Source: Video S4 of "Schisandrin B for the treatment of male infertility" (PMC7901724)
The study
The authors look for an active component in Wuzi Yanzong-Pill (WP), a traditional Chinese prescription, and test the compound schisandrin B (SB) in Balb/c mice modelling oligoasthenospermia (low sperm number and motility; "OM" mice). Groups are normal mice, untreated OM, and OM given testosterone propionate (TP), WP or SB for 2 weeks.

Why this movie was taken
It is one of five movies (S1-S5) of sperm samples from the cauda epididymidis, recorded on a Suiplus semen analysis system to compare sperm number and movement. The movies have no individual captions. If they follow the group order in the figure legend, this one is OM given WP (1.56 g/kg/day, intragastric, 2 weeks); this is inferred, not stated. Single panel, pale objects on a dark background; no fluorescent marker is mentioned. Frame interval and scale are not given; about half of the 540 frames are repeats. There is no printed clock or label.

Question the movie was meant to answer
How many sperm are in the sample, and how do they move, if at all?

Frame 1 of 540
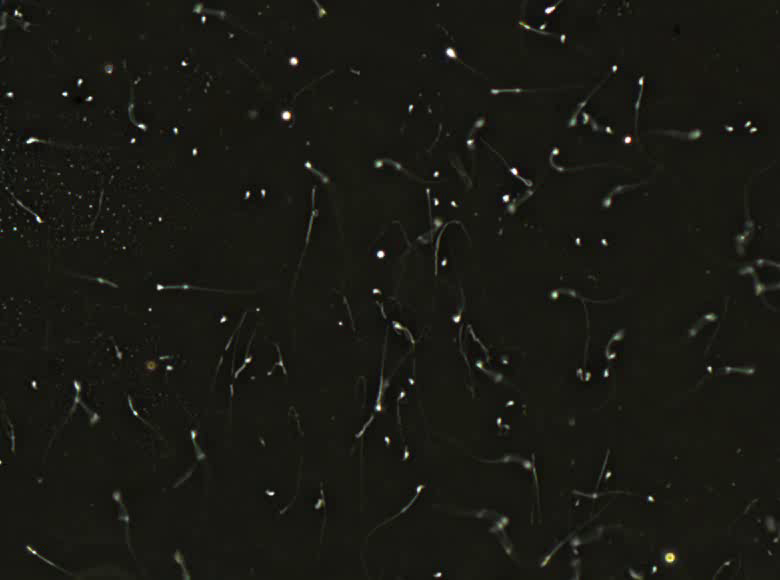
These are mouse sperm released from the cauda epididymidis, where mature sperm are stored nearly quiescent. Each has a hooked head carrying the DNA, a mitochondria-packed midpiece, and a long principal piece. In healthy sperm, dilution into medium normally brings in bicarbonate and calcium, which raise cAMP and PKA activity. Dynein motors then use ATP from midpiece respiration and principal-piece glycolysis to slide the axonemal microtubules, and the resulting bending waves push the cell forward. The oligoasthenospermia model lowers sperm number and weakens this beat; the movie asks how far both persist here, probably after WP treatment.

The sample contains several dozen recognisable sperm, well spread, with scattered light picking out heads and midpieces while the thin tails fade. Many flagella are nearly straight or gently curved, but others fold sharply or form hairpins. Some sperm have a bead some way down the tail, possibly a retained cytoplasmic droplet or a kink at the midpiece's end. Short bright bodies without visible tails could be detached heads, sperm seen on end or other cells; the finest specks are probably debris. Blurred sperm may simply lie at another depth. One frame cannot separate a bend caught mid-beat from a fixed one, so motility is still unknown, and without scale or comparison neither is concentration.

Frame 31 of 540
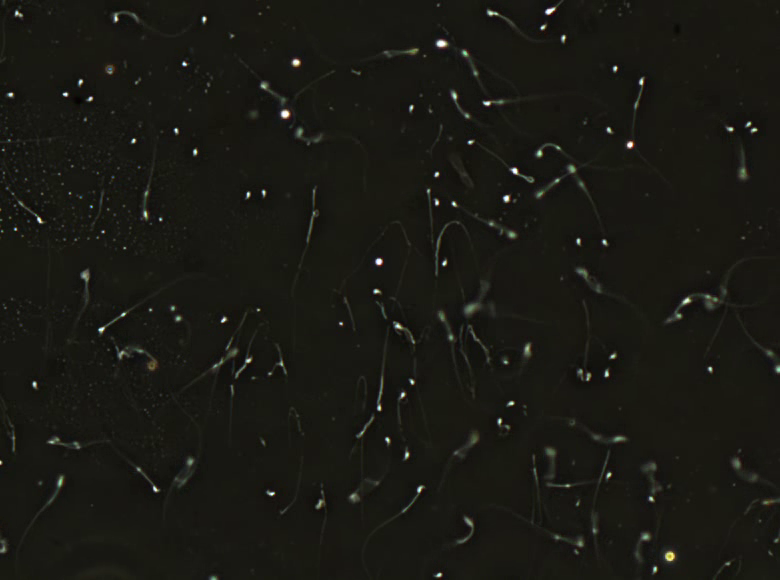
Many of these sperm are alive and swimming: their axonemes still generate bending waves, so dynein is working and ATP is available. Swimmers travel head first with the flagellum trailing. One at the right glides forward and turns through a curved path, another below it advances steadily, and a third makes slower headway while its hooked front straightens and bends again. Curved tracks probably reflect an asymmetric beat, which calcium can bias, or steering by the hooked head near a surface.

A second population does not move. The hairpin tails, many straight flagella near the centre and most small bright bodies keep the same shape and place, so those bends are fixed and these sperm are probably dead, stuck or never activated. Because the fixed cells are sharp and the swimmers smeared, I would revise my depth explanation: much of the blur is probably motion, although swimmers may also lie above settled cells. Beat frequency and speed remain unmeasurable without timing and scale.

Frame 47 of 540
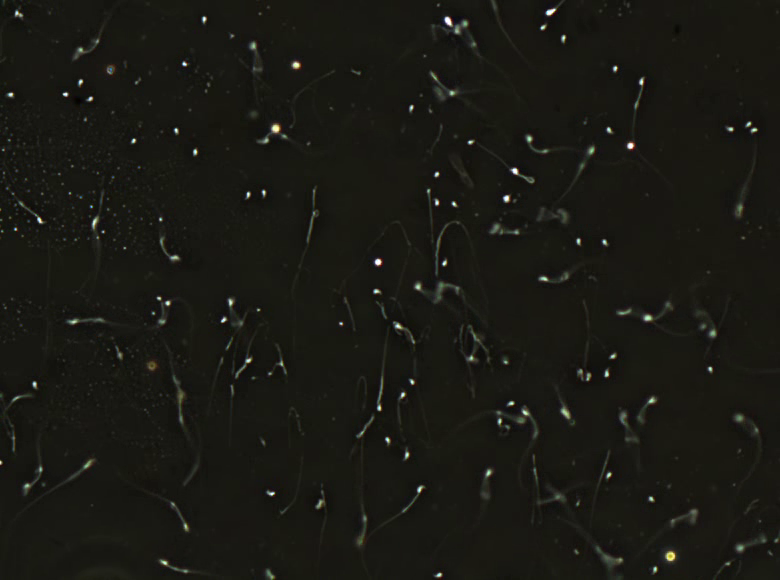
The motile sperm keep propelling themselves, and their headings show this is not fluid drift: on the left, one advances past another travelling nearly the opposite way, while fixed cells between swimmers stay put. Progress varies. Near the right side, two cells creep head first while their front portions bend and straighten, so much of the stroke swings the head sideways. Below them, another sperm curves through a clear turn, consistent with the asymmetric beat or surface steering suggested before.

A swimmer passes a stationary cluster without shifting it, so those cells are probably stuck to the glass. Elsewhere a round bright body moves slightly as sperm beat beside it, probably carried passively by contact or local flow.

One sharp, nearly straight sperm on the left bends and then moves off, so I correct my earlier cue: sharpness alone does not mark an immotile cell. The central hairpins still do not change.

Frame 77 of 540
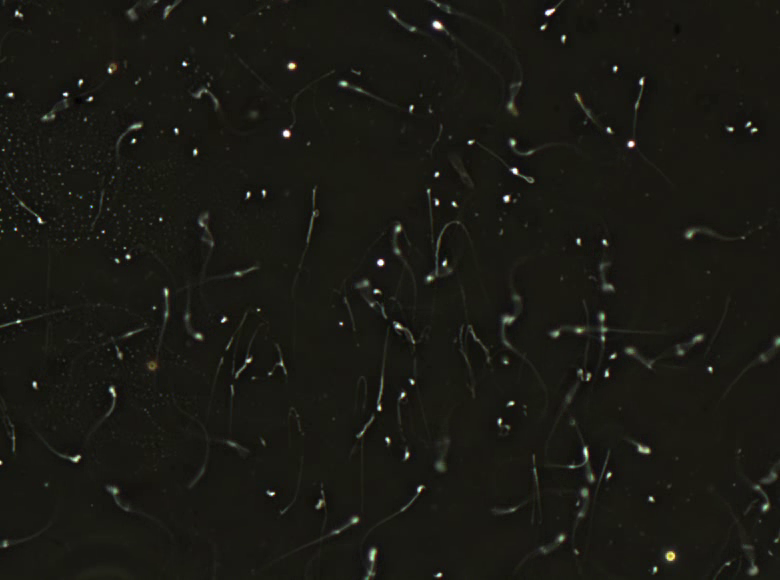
The swimmers keep up their beat across this interval, so dynein still has ATP, but the stroke turns into distance unevenly. The two slow cells on the right keep moving head first while their front portions fold deeply and reopen. Such large bends with modest progress could reflect hyperactivation, which in mouse sperm needs calcium entry through CatSper channels, or just an inefficient stroke; these frames cannot separate the two.

One of them crosses a sperm swimming almost at right angles, and both continue past a stationary cluster, so they are probably overlapping at different depths rather than sticking. Near the upper right edge, a sperm swings from a downward to a leftward heading, another turn under its own power.

A swimmer on the far left leaves the field while the hairpins and a smoothly curved cell at lower centre hold their shapes. Motile sperm therefore turn over while fixed ones stay, and a single-field count is only a snapshot.

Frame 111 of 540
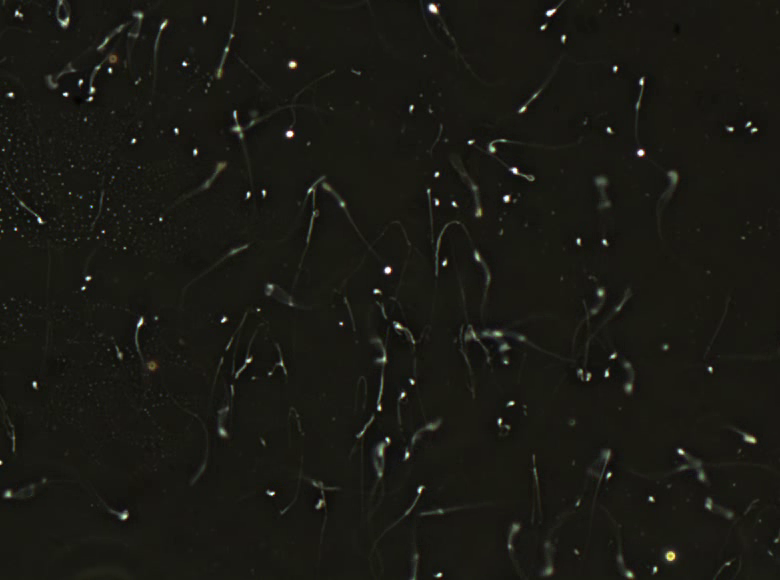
The motile sperm keep turning dynein-driven bending into travel, and differences in the beat now show as differences in path. Right of centre, one advances steadily rightward while its head swings from side to side and alternates between sharp and blurred, probably because the flat head rolls as the flagellum bends, though motion blur could contribute. Above it, another reorients from leftward to upward, its tail sweeping round behind it; an asymmetric beat, which calcium can promote, would produce such a turn.

The leftward cell that earlier crossed its neighbour still folds deeply, yet holds its heading as far as the central cells. That sustained progress makes hyperactivation less likely, since hyperactivated sperm in thin medium usually turn erratically.

Several swimmers now crowd the upper left, while one leaves past the right edge. Central hairpins stay fixed, and a swimmer overlaps a straight immotile cell without dislodging it, supporting attachment or separation in depth.

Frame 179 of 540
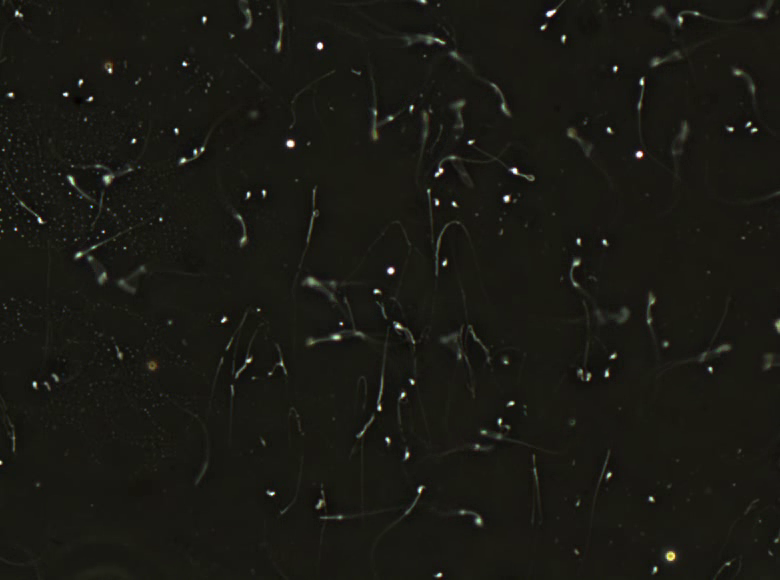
The motile sperm sustain propulsion, and the straighter swimmers show how: large bends to alternate sides largely cancel, leaving net forward travel. The deeply folding leftward cell passes the central hairpins and probably emerges on their far side beside a second swimmer, which further weakens the case for hyperactivation. Left of centre, another sperm swings its front up, then down, yet keeps travelling leftward. Its dynein may switch fairly evenly between the two sides of the axoneme, or the cell may roll about its long axis, which lets mouse sperm with an asymmetric beat swim straight on average (PMC4354980).

The beat is not uniform across cells. Near the bottom, a sperm with an almost straight tail creeps leftward over a shorter distance, probably because its low-amplitude waves generate less thrust.

A round bright body near the top shifts while a sperm beats against it, then largely stops once that cell moves on, strengthening the case for passive carriage. Swimmers clear much of the lower right, leaving mainly fixed cells, while the beaded straight sperm near the centre stays put after a swimmer crosses it.

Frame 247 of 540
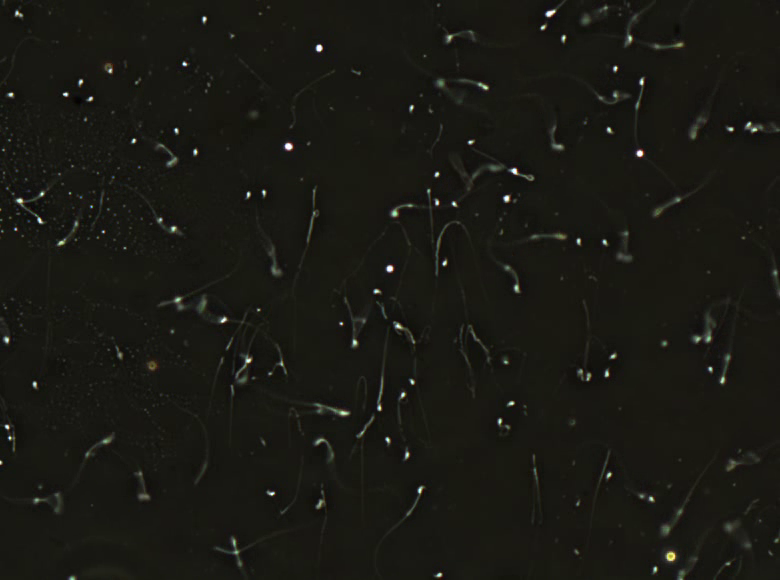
The motile sperm still generate enough thrust to work through a crowded spot without sticking there. Left of centre, two leftward swimmers and one heading down converge on a group of fixed, folded tails, where their beating fronts overlap in a brief tangle. Most likely all three come through: the upper leftward cell curls downward as it meets the others and leaves rightward past the group, the lower one pushes on leftward and swings upward, and the third continues down among the fixed tails, which keep their shapes and places. This argues against lasting agglutination and supports firm attachment of the immotile cells. Only one swimmer changed course sharply, just as the fronts overlapped, so contact may have turned it, although an asymmetric beat could do the same and the cells may lie at different depths.

The straight-tailed cell near the bottom continues creeping leftward, covering roughly half the distance of the brisker swimmers. Its dynein motors are therefore persistently active, but its low-amplitude beat probably yields little thrust. New swimmers enter the lower left and lower right, so the earlier clearing was temporary and motility shows no visible decline.

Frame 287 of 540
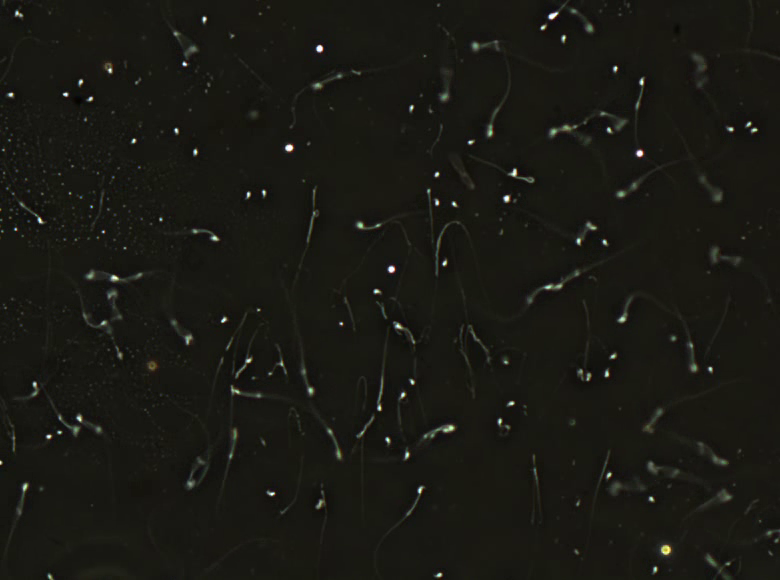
The motile sperm are still converting dynein-driven bends into travel, and the spread in performance is clear. In the upper right, one turns smoothly from rightward to upward and then leftward, while another holds a down-left course across the right half. The first probably has a more asymmetric beat, though surface steering remains possible.

Two others cross near the straight sperm that seems to end at a round bright body. Both keep their headings and the straight cell does not move, again arguing against mutual sticking.

Right of centre, a sperm with a strongly curved front swings its head from downward to rightward but makes little progress. Another creeps left above the central hairpins, covering about a quarter of the distance of the down-left swimmer. Both are active but inefficient, perhaps from lower beat power or drag at the glass. The rightward swimmer clears the fixed tails, so contact there was temporary.

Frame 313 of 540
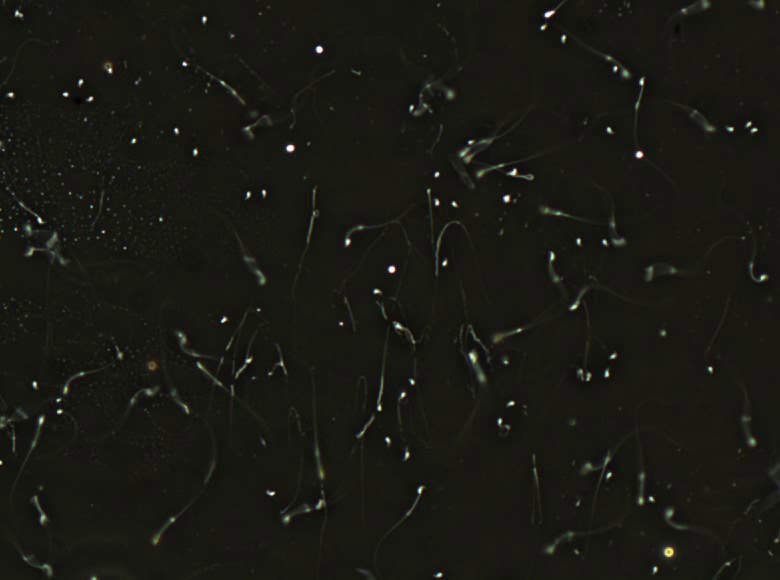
The motile sperm are still beating strongly, and differences in bend symmetry send neighbours on different paths. Right of centre, two cross just above a pair of stationary bright bodies. One continues leftward, while the other goes from up-right through rightward to downward, its tail sweeping round. That tight turn suggests dynein activity biased to one side of the axoneme, perhaps by calcium, though a surface or the brief overlap could have steered it. Beyond them, a leftward swimmer flicks its head up and down yet holds course, as balanced bends would allow.

Another sperm keeps its front hooked downward while sliding leftward about half as far as the brisker of these. A bend that persists without making the cell circle is probably a stiff or slowly changing front, with thrust coming from the fainter tail behind it.

Near the centre, a swimmer turns from rightward to upward and overlaps the fixed hairpins, which do not shift. Motility shows no visible decline.

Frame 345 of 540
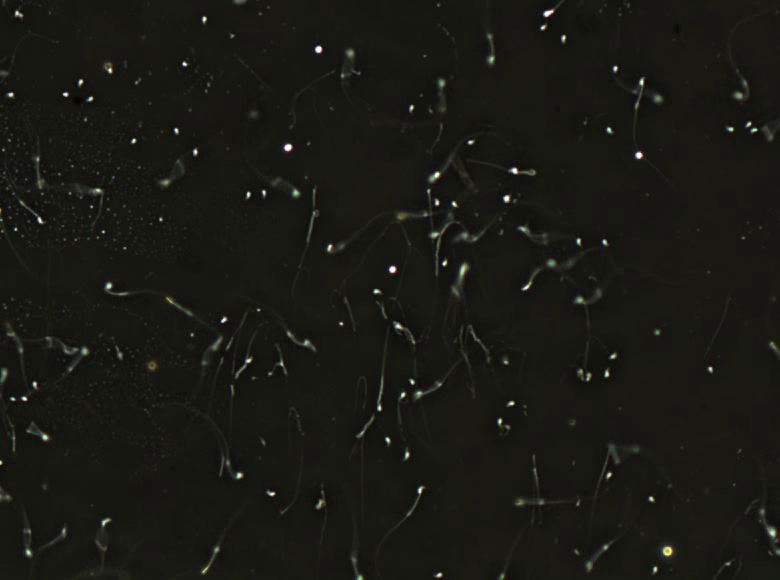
The motile sperm still power steady travel, and the sperm right of centre that made the tight turn now shows more of its steering. It continues from downward to leftward in the same rotational sense, well after leaving its neighbour, which weakens my suggestion that brief overlap steered it. A one-sided dynein bias or surface steering fits better, although the cell then holds a roughly leftward course, so any bias has probably eased.

The nearby hooked-front sperm keeps that curve while creeping left, supporting a stiff or slowly changing front with thrust from the tail behind.

Below centre, the upward swimmer and one heading down-left overlap the hairpins, then emerge on opposite sides. The hairpins keep their shapes, again arguing against lasting mutual adhesion. Above them, one sperm beats with little net progress while its neighbour turns down, then left, and moves away. Motility shows no visible decline.

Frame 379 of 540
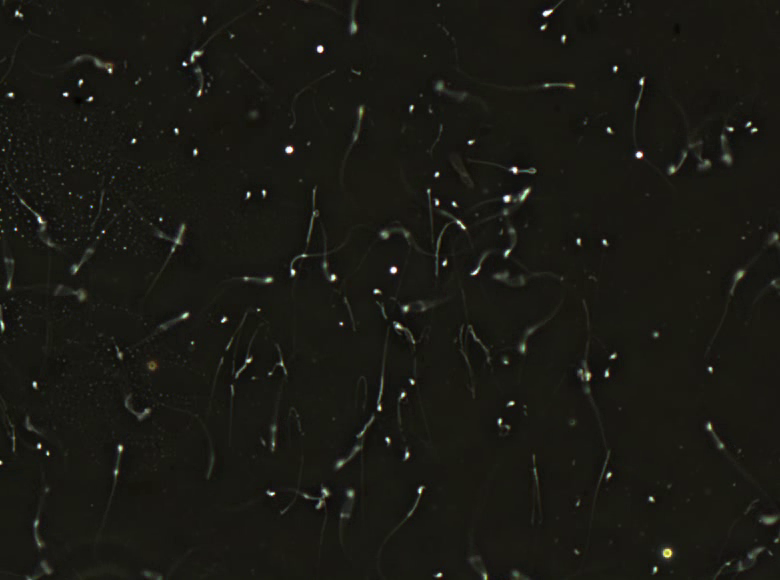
The motile sperm are still powered, and their steering differs from cell to cell. Above centre, one turns from leftward to upward, while another near the top turns from downward to rightward, in the opposite rotational sense, then runs nearly straight. Opposite turns in one field rule out shared flow. Mouse sperm are asymmetric and can lie on either side, so a similar one-sided dynein bias could probably curve them either way, though surface steering remains possible.

Between their paths, another sperm keeps its head almost in place while its front swings from below the head to beside it. Its axoneme is probably still active but the head tethered to the glass, so thrust becomes rotation. Poor progress therefore need not mean low ATP.

The hooked-front sperm still creeps left with its curve preserved, again supporting a stiff or slowly changing front. Lower right, a swimmer that crossed a straight immotile sperm leaves it in place and turns downward, while the central hairpins stay fixed. Motility shows no visible decline.

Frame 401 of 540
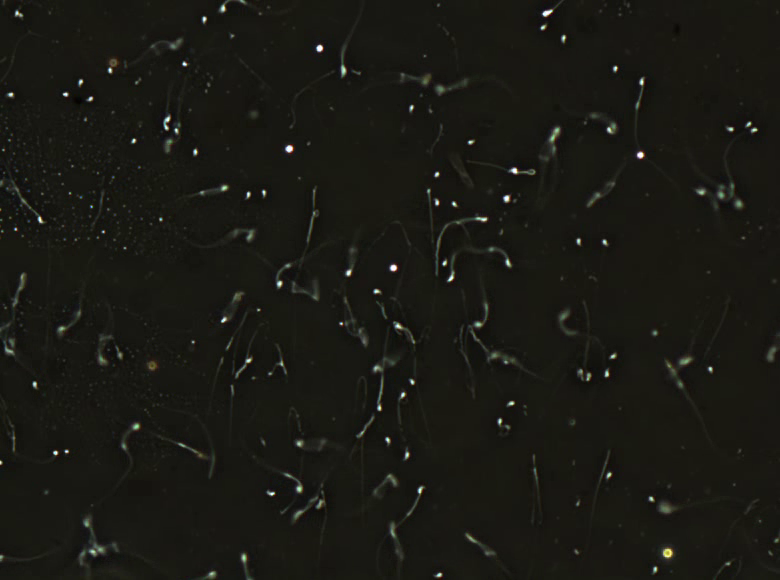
The motile sperm remain powered, and at least one keeps turning in the same sense. Above centre, the sperm that went from leftward to upward keeps rotating the same way, now to rightward, which suggests a persistent one-sided dynein bias or continued surface steering. The near-top cell that turned from downward to rightward now veers down-right, against its earlier rotation. It may have rolled onto its other side, which abruptly switches the turning direction of free-swimming mouse sperm (PMC4354980), but a single swing of the front could look the same.

Between them, the tethered sperm keeps its head in place while its front swings, strengthening the case for attachment despite active motors. The hooked-front sperm still creeps left with its curve, beside a swimmer turning from leftward to downward. Next to it, another sperm swings its head from downward to rightward with little headway, so its axoneme is active but mostly rotates the cell.

Right of centre, a down-left swimmer slows at the fixed hairpins and reorients up-left, perhaps through contact. At the far right, two downward swimmers converge with another cell; whether they separate is unresolved. Motility shows no visible decline.

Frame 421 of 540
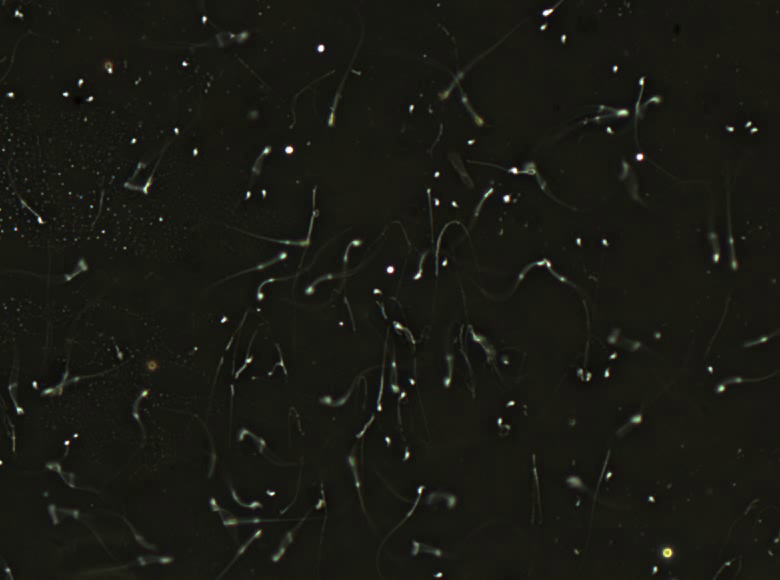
The motile sperm still generate enough dynein-driven thrust to come out of close encounters. At the far right, the convergence I left open resolves: one sperm swims off leftward, then its front swings upward, while two continue downward side by side. This again argues against lasting adhesion. The pair's shared course could reflect flow coupling between their beats, but chance alignment is equally possible.

Near the top, the sperm that had turned from leftward through upward to rightward meets the tethered one almost head-on and crosses it. The free cell then heads down-right, still rotating in the same sense, so a persistent one-sided bias explains its turn without contact. The tethered cell keeps its head close to its old spot while its body swings to point down-left.

In the upper right, the near-top sperm that had veered down-right straightens and moves rightward, with a second swimmer behind it, past the straight cell that seems to end at a round body. Its veer was brief, closer to a swing of the front than a lasting reversal.

Right of centre, an upward swimmer turns up-left and meets a slower rightward one; the outcome is unresolved. The central hairpins remain fixed, and motility shows no visible decline.

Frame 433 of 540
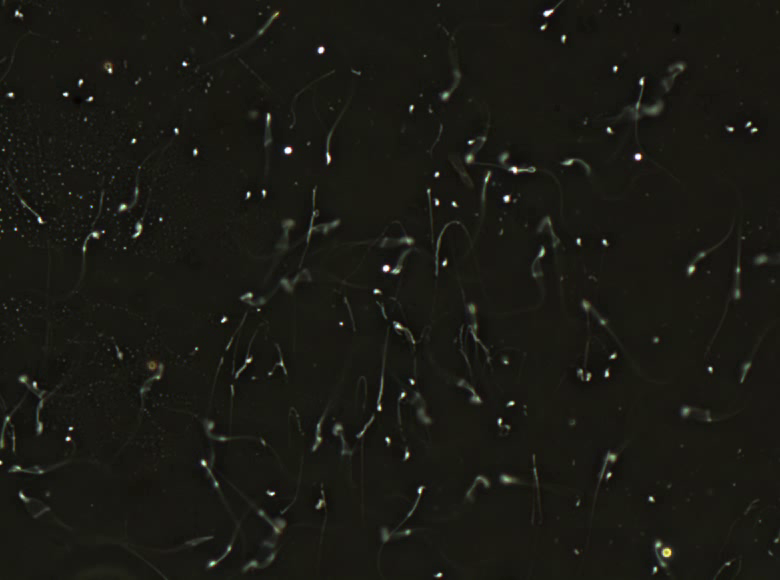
The motile sperm still supply their own thrust, and several encounters now resolve without sticking. At the far right, the side-by-side pair separates: one veers down-left while the other continues downward. Their shared course was therefore brief, which favours chance alignment over the flow coupling I suggested, although weak coupling cannot be excluded.

Near the top, the crossed pair uncrosses: the free sperm swims well downward, while the tethered one keeps beating with its head near the same spot, so only one of two active axonemes gains distance. Right of centre, the slower rightward sperm swings its front upward but hardly advances, while the up-left swimmer turns upward and moves clear of it. Contact could have rotated the slower cell, but so could a one-sided dynein bias or the surface.

Below centre, two swimmers converge from opposite directions among the fixed tails, one moving down-left and the other up-left. The hairpins around them hold their shapes, so these active beats are not dragging the attached cells along. Motility shows no visible decline.

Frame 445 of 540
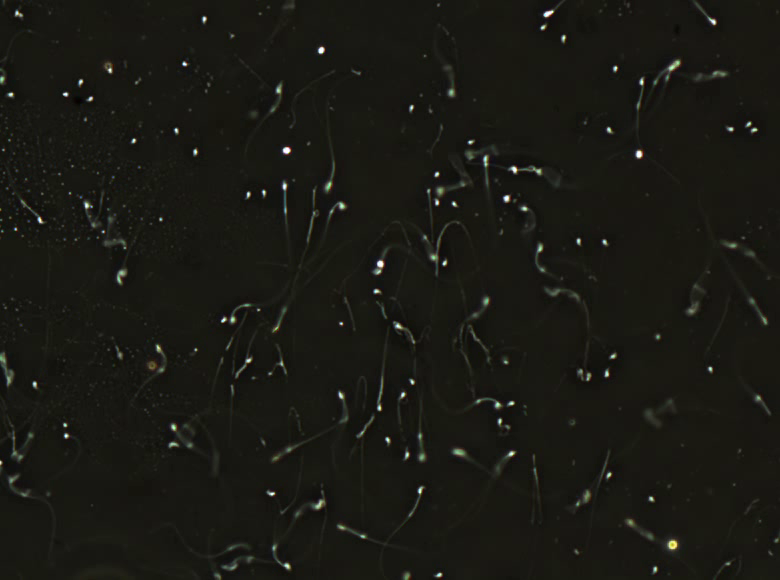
The motile sperm keep powering themselves, but thrust turns into distance very unevenly among neighbours. Below centre, the converging pair comes apart: one swims down-left while the other points upward, and the fixed hairpins between them keep their shapes, so this encounter also ends without adhesion.

Right of centre, the slower sperm bends and reopens its rear while its head barely advances and the leader moves away. Its axoneme is active, so the head is probably tethered or dragging on the glass. A third sperm approaches both from below.

Beside the central hairpins, the hooked-front sperm arrives at the round bright body, presses its front against it and shifts it up-left by less than the body's own width. Its slow glide therefore carries real thrust, enough to move a loose object but not the attached tails, and the hook keeps its curve under that load. At the far right, the separated pair diverges further, again favouring chance alignment. Motility shows no visible decline.

